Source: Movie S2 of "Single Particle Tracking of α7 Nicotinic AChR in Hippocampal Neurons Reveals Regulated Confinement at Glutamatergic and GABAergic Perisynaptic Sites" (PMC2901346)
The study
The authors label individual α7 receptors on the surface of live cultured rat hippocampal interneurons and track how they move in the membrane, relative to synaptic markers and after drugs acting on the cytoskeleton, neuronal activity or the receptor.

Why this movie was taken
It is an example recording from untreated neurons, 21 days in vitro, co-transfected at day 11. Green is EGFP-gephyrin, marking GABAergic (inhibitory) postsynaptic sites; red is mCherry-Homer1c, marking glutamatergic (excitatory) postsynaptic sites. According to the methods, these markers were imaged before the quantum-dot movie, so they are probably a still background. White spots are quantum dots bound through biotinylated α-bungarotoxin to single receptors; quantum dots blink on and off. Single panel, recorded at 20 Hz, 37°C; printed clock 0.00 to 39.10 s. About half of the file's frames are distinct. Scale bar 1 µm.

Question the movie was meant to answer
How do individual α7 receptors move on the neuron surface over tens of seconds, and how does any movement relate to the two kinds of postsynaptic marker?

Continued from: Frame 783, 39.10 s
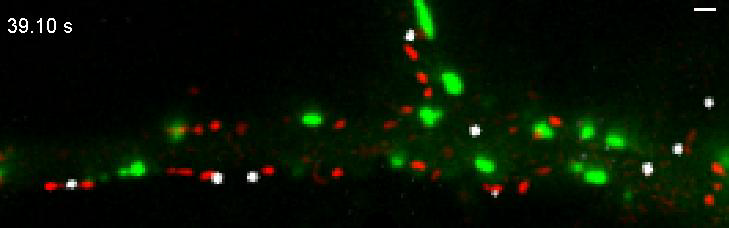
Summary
The dendrite membrane lets α7 receptors diffuse sideways, while local obstacles or binding partners, not identified here, reversibly hold some of them. Restraint was plain in the branch and shaft-edge receptors beside Homer1c and in a mid-shaft receptor away from strong clusters; all kept nearly the same places from early frames to the end, apart from blinks. The branch receptor also lies about half a micrometre from a large gephyrin cluster.

Other receptors roamed. One, followed with only momentary gaps, lingered beside strong gephyrin from about 2 to 7 s, with a round trip to weak gephyrin at 5.8 s, explored extrasynaptic membrane, returned at 12.6 s, left by 15.6 s, touched an upper gephyrin cluster at 33.5 s and ended locked in extrasynaptic membrane. A second mobile receptor flickered on nearby from 25.1 s. The mid-shaft wanderer visited the side of the gephyrin at the branch base, then crossed the shaft to a faint Homer1c spot at about 34.7 s, lingering until at least 38.9 s. A lower-margin receptor moved from one Homer1c patch to the next between about 8 and 10 s and stayed around the second. Reversals and still neighbours favour diffusion over directed transport or dendrite drift. The free receptor's mean squared displacement grew in proportion to time up to 3 s, at about 0.1 µm² per second, as expected of diffusion.

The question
Partly. Individual α7 receptors range from nearly fixed to moving several micrometres, and some alternate between movement and pauses. Both behaviours occur near each marker: holding beside Homer1c at the shaft edge (0.00 to 39.10 s), sliding along and between Homer1c patches (6.80 and 10.10 s), and lingering at strong gephyrin before leaving (6.80 and 15.60 s). A mid-shaft receptor stays fixed away from strong clusters (6.80 to 39.10 s). Marker proximity alone therefore does not predict mobility. With few receptors, blinking, still markers and limited resolution, this movie cannot show synaptic entry or whether either site slows receptors on average.

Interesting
First, a mobile receptor arrested both beside markers and away from them. It stood almost still at the strong gephyrin edge for about a second (14 to 15 s), but also about 0.8 µm beyond weak gephyrin (16.4 to 17.6 s) and, longest, roughly 1 µm or more from any marker (36.2 to 39.10 s). Unlabelled partners, cytoskeletal traps or presynaptic contacts could hold it there. The arrests are clear; their cause is unknown. Tracking with presynaptic and cholinergic-terminal markers, plus an unrelated membrane protein, would separate specific binding from general obstacles.

Second, the same receptor ran back and forth along one narrow line for about 4 s (27.2 to 31.4 s), covering about 0.8 µm with a sideways spread of only about 0.03 µm. A submembrane filament or a membrane fold could fence it in. Confidence is moderate, because it is one episode in a projected image. Faster tracking with a live actin or microtubule label would test it.

Third, a lower-margin receptor transferred between Homer1c patches (8 to 10 s) and finally stayed within about 0.4 µm (39.10 s), while another crossed most of the gap between two further patches (28.3 to 30.8 s). Neighbouring excitatory sites might share receptors, with local restraint changing over seconds. The movement is well supported, exchange between synapses only tentative. Longer tracking with a non-blinking monovalent label, live synaptic markers and state-switching analysis, across many dendrites, would test both.

